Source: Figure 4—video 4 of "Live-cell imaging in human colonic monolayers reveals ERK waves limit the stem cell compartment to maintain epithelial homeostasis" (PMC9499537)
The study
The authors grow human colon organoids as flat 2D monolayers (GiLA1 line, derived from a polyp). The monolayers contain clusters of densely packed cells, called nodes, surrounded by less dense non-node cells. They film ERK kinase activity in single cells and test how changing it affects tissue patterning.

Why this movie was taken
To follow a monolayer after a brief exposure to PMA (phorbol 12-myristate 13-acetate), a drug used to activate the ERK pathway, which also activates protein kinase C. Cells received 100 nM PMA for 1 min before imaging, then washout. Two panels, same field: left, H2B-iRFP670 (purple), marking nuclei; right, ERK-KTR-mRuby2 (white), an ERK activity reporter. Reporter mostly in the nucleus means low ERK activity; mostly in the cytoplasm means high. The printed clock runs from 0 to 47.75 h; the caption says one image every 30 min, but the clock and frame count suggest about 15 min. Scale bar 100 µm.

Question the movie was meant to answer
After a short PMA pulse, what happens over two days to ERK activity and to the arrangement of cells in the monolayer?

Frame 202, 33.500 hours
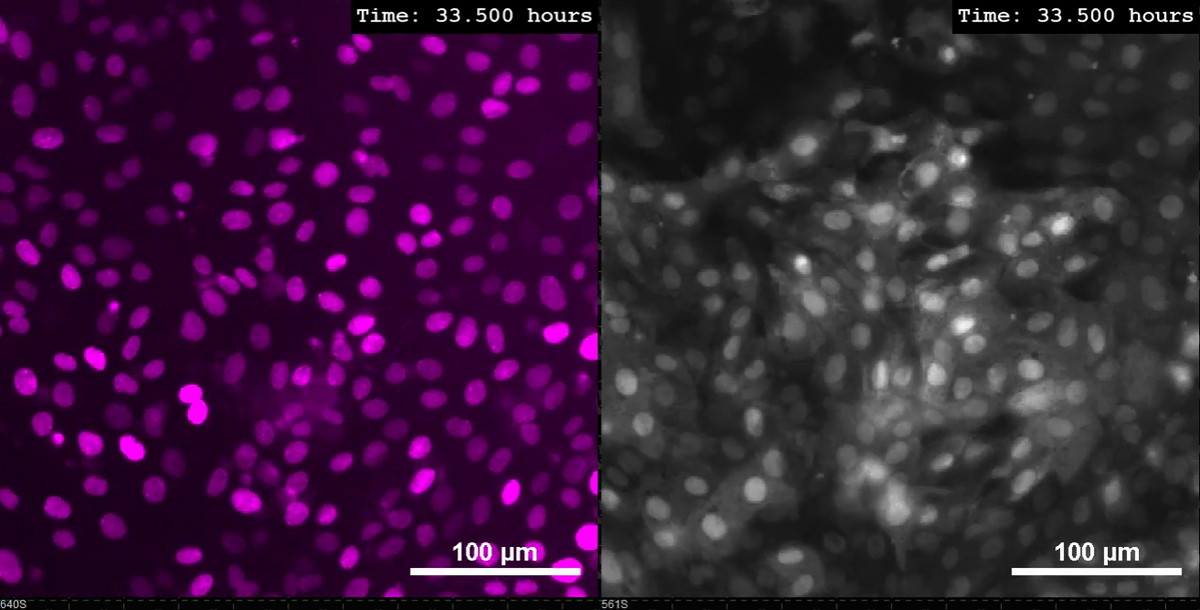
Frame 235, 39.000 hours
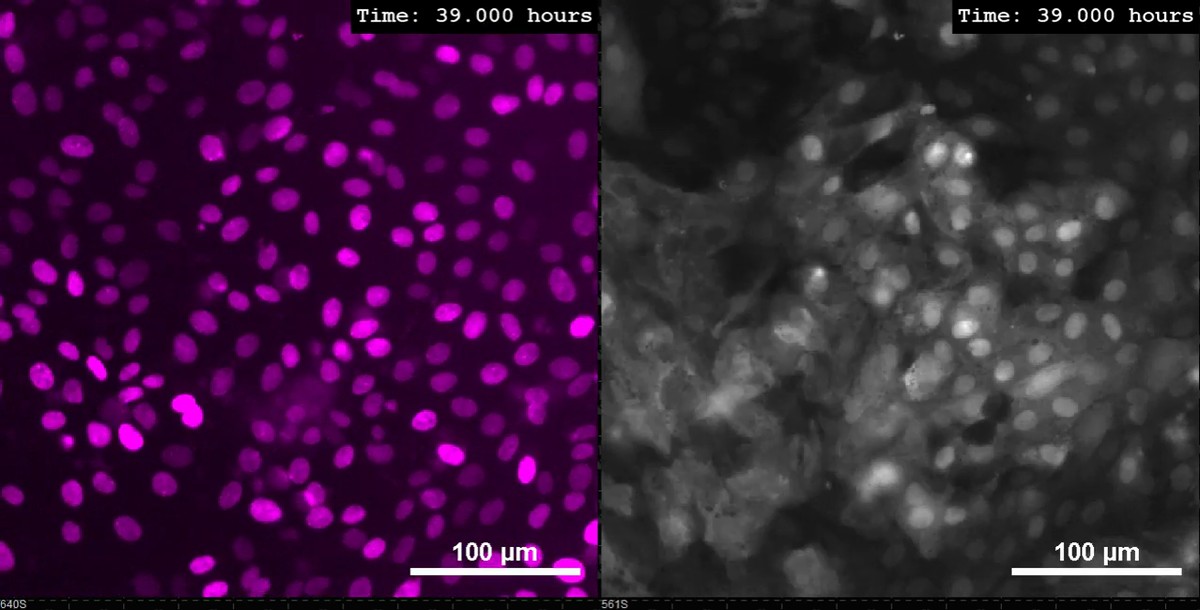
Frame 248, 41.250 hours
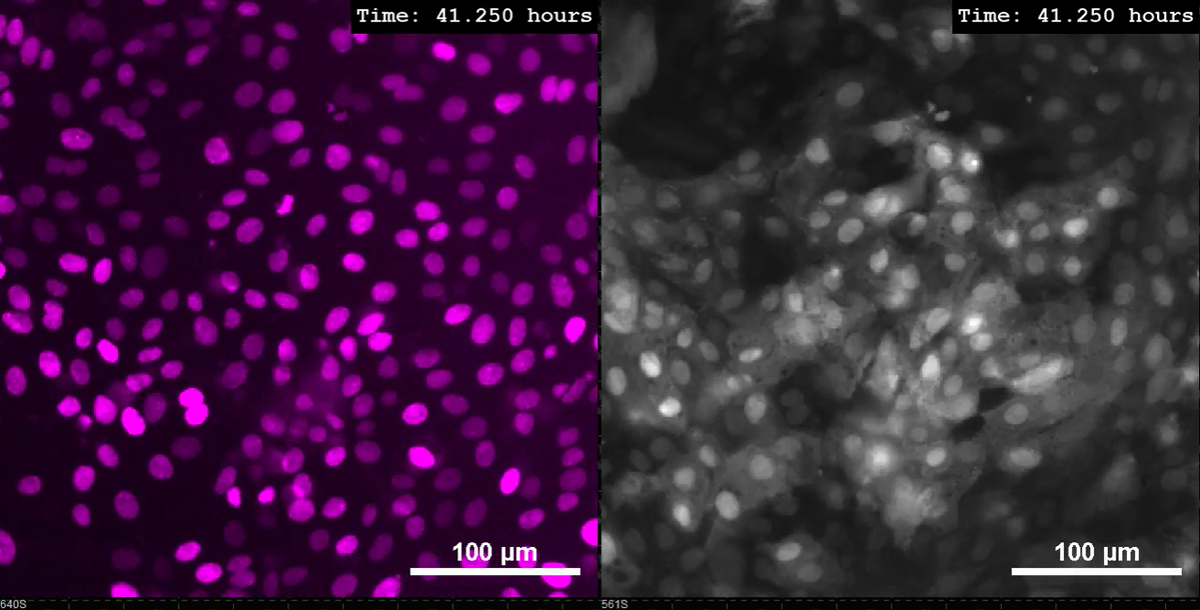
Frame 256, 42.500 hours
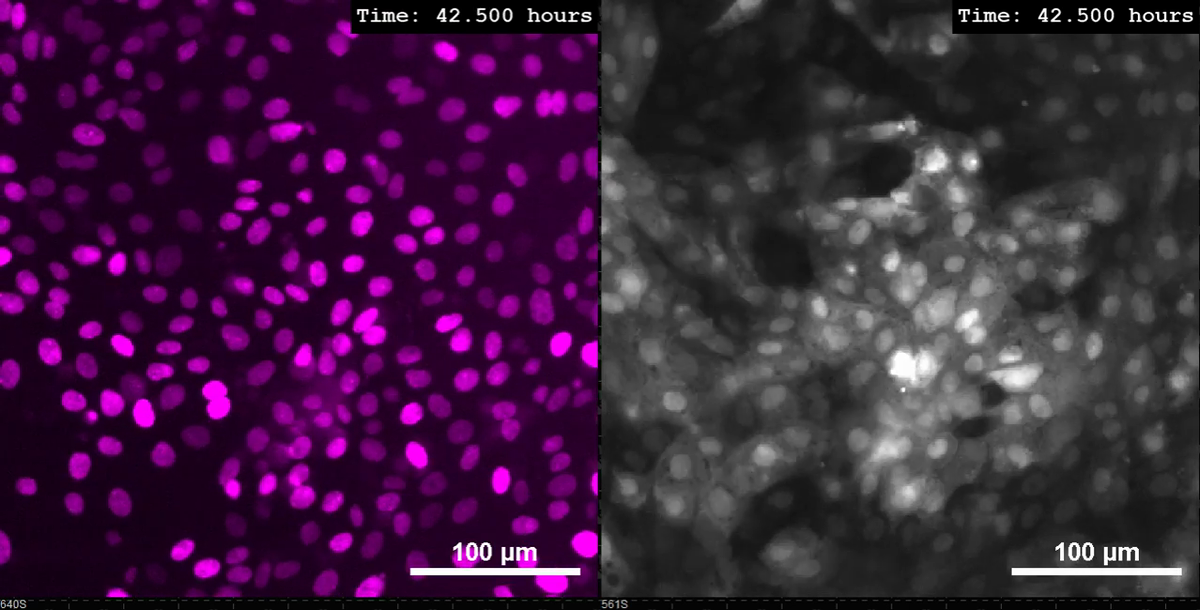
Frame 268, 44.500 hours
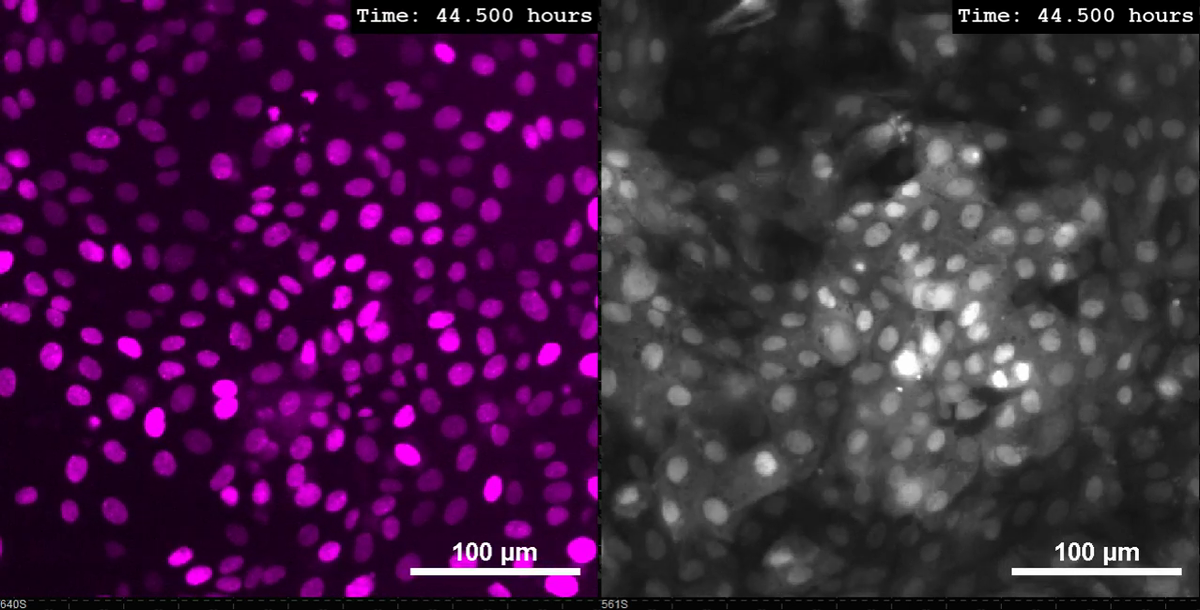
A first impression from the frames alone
Focal ERK wave followed by inward rosette of the activated cells. Seen: at 38.5 h cells around one point lose nuclear KTR while H2B stays sharp. The front passes about 100 µm by 39 h, and the inner nuclei become elongated, point inward and close in by 39-39.25 h. KTR contrast is back by about 39.75 h. Known: dying epithelial cells can trigger radial ERK waves via metalloprotease and EGFR, and extrusion draws neighbours inward. Inference: one dying or extruding cell launches both the wave and the convergence. It is unresolved whether ERK drives the contraction or both are parallel outputs of extrusion.

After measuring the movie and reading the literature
Dying cell sends ERK ripple, neighbours close in
About 38 hours after a brief drug pulse, one nucleus in the colon cell sheet suddenly shrinks, ERK activity switches on around it and then farther out for about an hour, and most cells nearby move a few micrometres inward; the same paper already reports this behaviour in sheets without the drug.

What cannot be shown comes first. This movie has no caspase or brightfield channel, no inhibitor and 15-min sampling, so neither the kind of death nor whether ERK drives the movement can be tested in it. The ERK-then-motion order also failed a check: at a motion threshold of 2 um per frame 25 of 39 cells move after reporter export, but at 1 um per frame 16 of 42 move after and 18 before.

The event itself is real. Only 192 of 288 frames are distinct. At 38.5 h one dim nucleus on the left flank becomes a compact bright spot and later a diffuse remnant. In the same frame the cells around it lose nuclear reporter: the nucleus-to-ring ratio within 25 um falls from 1.51 to 0.96, and cells at 110-140 um reach their low half an hour later. All 17 tracked cells within 65 um respond, 9 of 10 at 65-85 um, then 7 of 16, 6 of 16 and 4 of 29, against 5 of 74 beyond 180 um. Onset is later with distance (rho 0.72, 42 cells). Sharpness is stable, so it is not a focus change.

Cells also converge. Within 140 um, 50 of 59 tracked cells move inward by more than 3 um, and the best convergence in the field is 2.69 um per frame against at most 0.73 in earlier windows. The movement reaches farther than the detected ERK response: 23 of 29 cells at 140-180 um moved, while 4 responded. This leaves room for passive pull. Nuclei near the centre elongate, but that they point at it is poorly supported, so 'rosette' is loose.

One dying cell starting both remains the best reading, about 85%, from one event. The paper's own movies fit: convergence is strong in the DMSO movie and absent in the gefitinib movie, one each.

This is already in the source paper. Figure 3, its supplements and the text report ERK waves from apoptotic cells, movement of neighbours toward them and loss of both under gefitinib. Related waves and directed migration are published in MCF10A.

What is left is narrow: the paper's account of this post-PMA experiment (Figure 4G, video 4) does not mention waves. Here one well-measured wave occurs at 38.5 h, and one possible second at about 42 h has no identified source. Whether waves after PMA are normal in number or size, or relate to nodes failing to return, needs many fields with untreated matches.

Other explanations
(1) ERK wave and inward motion are parallel outputs of extrusion, with at least part of the motion a passive or contractile pull: about 40% as a contributor. For: 23/29 cells at 140-180 um move with only 4/29 detected responders; order unresolved. Against: the gefitinib movie shows no convergence, though that is one movie. 
(2) Focus or display change: about 2%. Sharpness is stable, far cells unaffected, and ratios fall below 1, which blur would not give (inference). 
(3) Mitosis at the source, not death: about 8%. One condensed frame could be metaphase; it is followed by a diffuse remnant and no two daughters were seen. 
(4) Direct late effect of PMA: about 5%; a global effect would not be focal and distance-delayed. 
(5) Chance coincidence of background motion: about 1%; convergence 2.69 against at most 0.73 um/frame in pre-event windows.

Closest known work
PMC9499537 (opened; source paper, nearest): same wave, source type, inward motion and EGFR dependence in the same kind of monolayer; differs only in that it describes these without PMA. 
PMC7498266 (opened; Aikin 2020): ADAM17- and EGFR-dependent ERK waves and directed migration toward oncogenic cells, with examples around spontaneous deaths, in MCF10A; mainly an oncogenic trigger. 
PMC11308913 (opened passages; Dobrzynski 2024): apoptosis-triggered radial ERK waves via MMP and EGFR in MCF10A; concerns survival and detection. 
PMC8548211 (abstract only): EGFR ligands in ERK waves of collective migration. 
Left as new: only that one such event occurs 38.5 h after a PMA pulse.

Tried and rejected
ERK-before-motion was first claimed from one threshold (>2 um/frame) and is withdrawn: over 16 threshold pairs the mean lag runs from -0.12 to +0.26 h. A first run used a wrong centre, a neighbour nucleus, and was repeated at the condensing nucleus. An inward-pointing rosette is only weakly supported. A shorter wave range after PMA was dropped: the field is about 350 um wide, the source is near its edge, and 185 published diameters are broad. Smaller KTR falls near 19.25, 26, 32 and 46 h were not tracked and are not counted as waves. Focus and duplicate-frame artefacts were rejected. The search for PMA with ERK waves found nothing relevant.

